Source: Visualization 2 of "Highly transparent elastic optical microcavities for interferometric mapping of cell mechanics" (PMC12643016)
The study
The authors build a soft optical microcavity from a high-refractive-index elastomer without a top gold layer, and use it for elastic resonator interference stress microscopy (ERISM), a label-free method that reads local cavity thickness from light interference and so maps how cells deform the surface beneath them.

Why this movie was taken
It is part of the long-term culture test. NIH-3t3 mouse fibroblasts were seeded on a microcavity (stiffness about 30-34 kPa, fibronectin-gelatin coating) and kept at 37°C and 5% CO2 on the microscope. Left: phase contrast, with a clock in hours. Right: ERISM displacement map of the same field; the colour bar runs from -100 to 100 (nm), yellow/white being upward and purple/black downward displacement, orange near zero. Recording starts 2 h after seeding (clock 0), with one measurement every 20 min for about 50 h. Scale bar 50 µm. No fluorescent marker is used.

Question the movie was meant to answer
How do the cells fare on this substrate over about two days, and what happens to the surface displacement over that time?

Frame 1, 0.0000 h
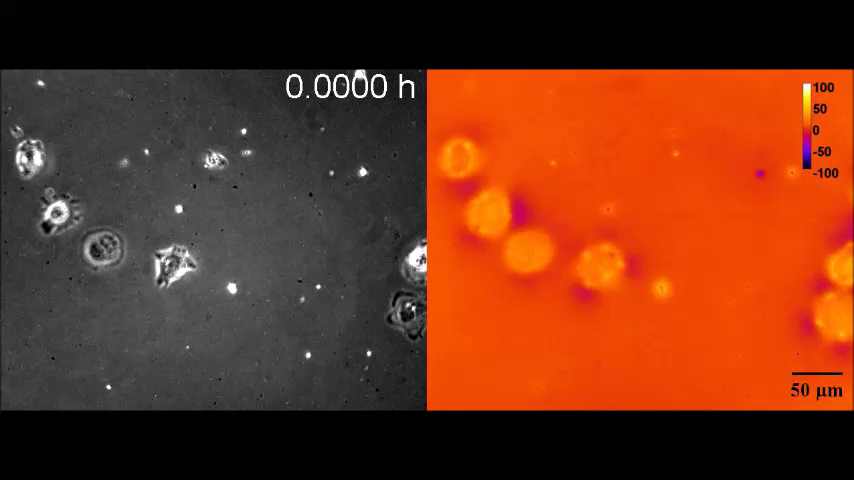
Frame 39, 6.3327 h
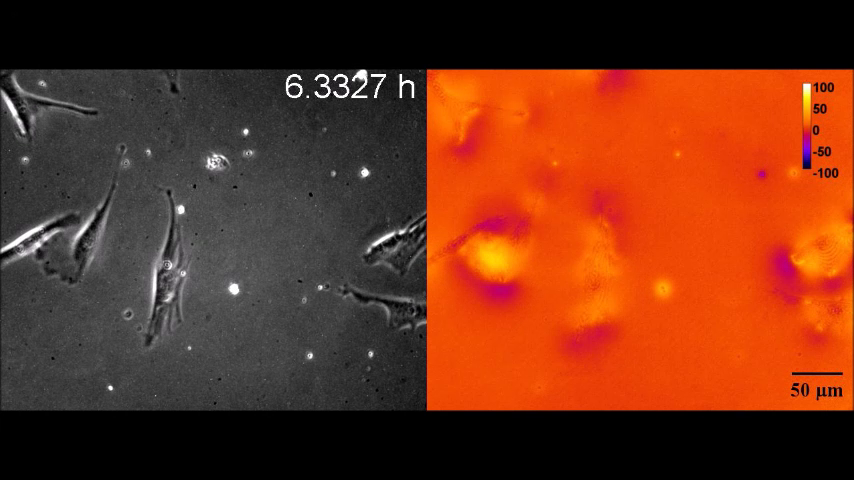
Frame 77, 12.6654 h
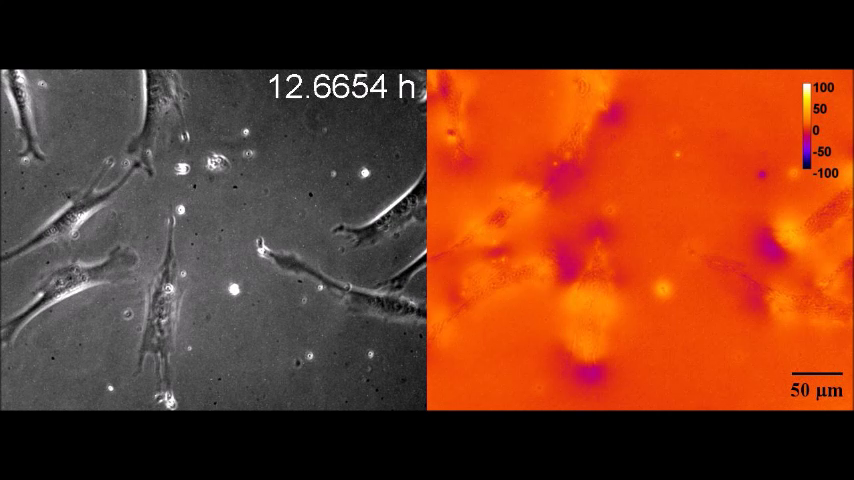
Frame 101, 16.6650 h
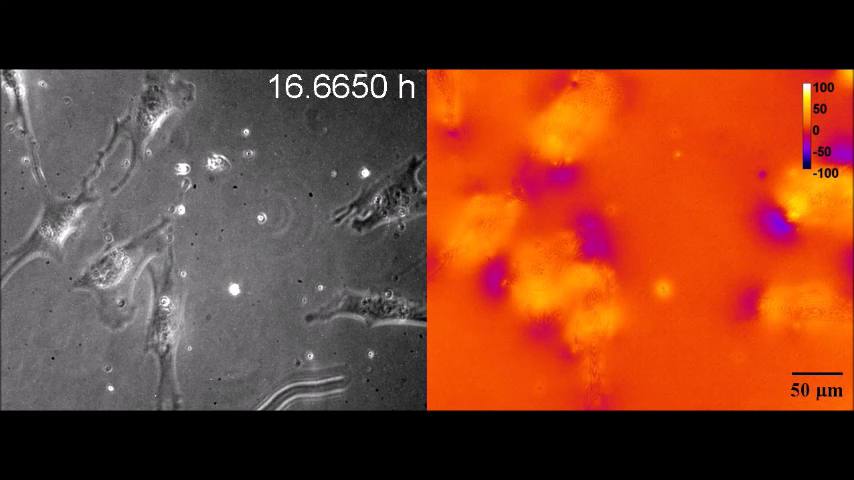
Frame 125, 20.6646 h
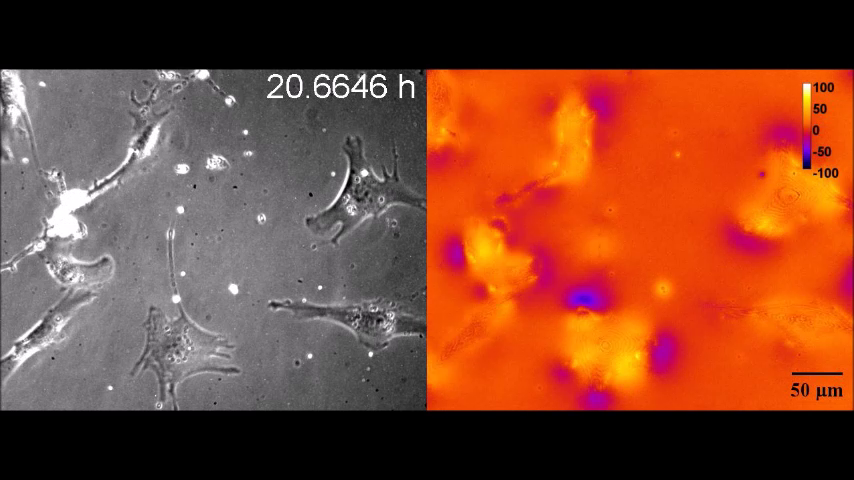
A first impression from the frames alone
The map contains far more uplift than depression at first, and the balance shifts over two days. Seen: at clock 0 the compact round cells read as smooth rises with hardly any depression beside them. The earlier estimate was about 6% of the field clearly raised and under 1% clearly depressed at clock 0, against about 21% and 10% at the end. Established: a thin, nearly incompressible film bonded to a rigid base should roughly conserve volume, so uplift and depression should balance. Inference: either a positive non-mechanical part sits under every cell (cell refractive index without a top gold layer, or adsorbed protein and membrane) and dominates before traction matures, or the compensating depression is spread too thinly to pass the threshold. If the first holds, depressions track traction better than rises, and early 'modest traction' is partly optical. The notes raise the optical issue but do not use volume balance as a test.

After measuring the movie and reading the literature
Early cell bumps mostly have matching shallow dips
Freshly settled cells seem only to raise the soft surface beneath them, but in five of six cells or cell pairs measured at the start, wide shallow dips beside them cancelled the raised volume within error, so the striking imbalance comes mainly from counting only strong signals.

The tests that would settle this, raw thickness maps and drug or removal controls, are not in the files. What follows rests on background-subtracted colour maps and few cells.

When a fibroblast settles on a soft film it should drag the surface inward. If the film hardly changes volume, material pushed up beneath the cell must be lost beside it. The first reader saw domes with almost no dips at clock 0 and asked whether part of the dome is optical, since this cavity has no top gold layer.

The thresholded imbalance is there. At +/-15 nm the main movie has 3.1% of the field raised and 0.4% lowered at clock 0, against 13.0% and 11.8% at the end. The other long recording shows a weaker version.

The dips, however, are present from the first frame, only shallower and wider. Around the four left cells together, signed displacement falls from +80 um3 over the core to +4 um3 with 40 um of surroundings, null spread 6; four later time points agree. Taken one by one in two movies, 5 of 6 objects cancel within 2 SD at clock 0, with residuals of both signs. The exception, a touching pair in v001, keeps 39% of its volume. Twenty minutes later only 3 of 6 are within 2 SD, and one isolated v001 object much later kept 4 to 32%. So balance holds for the early main-movie group and most early objects, not for every cell, and is not established for later hours.

Could processing have made the dips? A simulated high-pass filter matches their average, but predicts even halos and a halo round the debris. The real dips are lopsided and deeper, and the debris lacks that halo. The true filter is unstated, so this is not closed. Could the dome be optical? A model gives almost no shift for a thick cell and about +/-9 nm, of either sign, for single thin gaps or lamellae. The authors report a weak fringe artefact of this kind. A term of a few nm in some cells remains possible; one that dominates under every cell is not supported.

A layer model shows why the eye is misled: a ring of inward pull gives a dome with a dip at least five times shallower, two opposed poles give dips nearly as deep as the dome. Whether this explains the later shift is untested; the one cell followed showed no clean trend.

The paper describes the counteracting dips but counts only positive volume above a threshold. I found no signed balance there or in the passages read of related papers. The result is ordinary: mainly a threshold effect.

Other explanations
1. A positive optical or adsorbed term sits under every cell and dominates early (about 7%). FOR: without gold the readout is exposed to thin films; a transfer-matrix model gives about -8 to +9 nm for single clefts or lamellae, to -21 nm combined, and +3.6 nm for 5 nm of protein. The v001 pair keeps about +6.6 nm over its core and a later v001 object is also positive. AGAINST: a thick cell directly on the elastomer gives about 0 nm; at clock 0 residuals are -3.9 to +6.6 nm over six objects, three of each sign, against mean rises near 16 nm in the main group. No drug or removal test is available.
2. Background subtraction made the balancing dips from purely positive optical rises (about 13%). FOR: authors subtract mean thickness/background; a Gaussian high-pass of sigma 20-30 px matches mean ring depth and net volume. AGAINST: it predicts a debris halo of -1.7 to -3.0 nm (observed +1.4 to -1.1), even halos round cell c2 (-3.5 to -5.9 nm; observed -14.6 to +2.3) and a minimum of -8 to -13 nm (observed -24). The exact filter is not stated, so raw data would be needed.
3. True net film volume change (about 3%): residuals have both signs.
4. Colour-scale zero offset: unlikely; local background used, two inversions agree.
The remaining few per cent is unassigned.

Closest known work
Nearest: PMC12643016 (source paper, opened): reports uplift plus counteracting dips and an interference artefact, measures positive volume only. What is left as new is only the signed-volume check of early cells, a confirmation of expected elasticity in few objects.
PMC8196160 (opened by keyword): same ERISM family, gold-coated; uses indented volume as force readout; no signed balance in passages read.
PMC3762859 (opened by keyword): exact 3D elasticity for thin bonded gels near the incompressible limit; same mechanics class, not ERISM.
PMC10799850 (opened by keyword): NIH-3T3 normal tractions up at distal, down at proximal anchorages; cytochalasin lowers traction; tractions rather than film volume.
PMC7538907 (opened by keyword): out-of-plane displacement often matches or exceeds in-plane; no balance test seen.
PMC6106986: search result only.

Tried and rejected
Thresholded area as a stand-in for volume: answers a different question. Late full-field balance: baseline-dependent, opposite sign in the two movies. Automatic search for isolated later objects: 0 in the main movie, 1 object at 3 time points in v001, all net positive; too few to decide. Phase-bright objects as an optical control: mixed, many near zero but others up to about +34 nm mean; masks include flare and spread cells, so this neither supports nor excludes an optical term. First v003 inversion failed; redone, signals mostly below 10 nm. Peak/dip trend with elongation in cell c4: not found. Debris control: near-unbalanced at clock 0, but its later sums are contaminated by nearby cells.

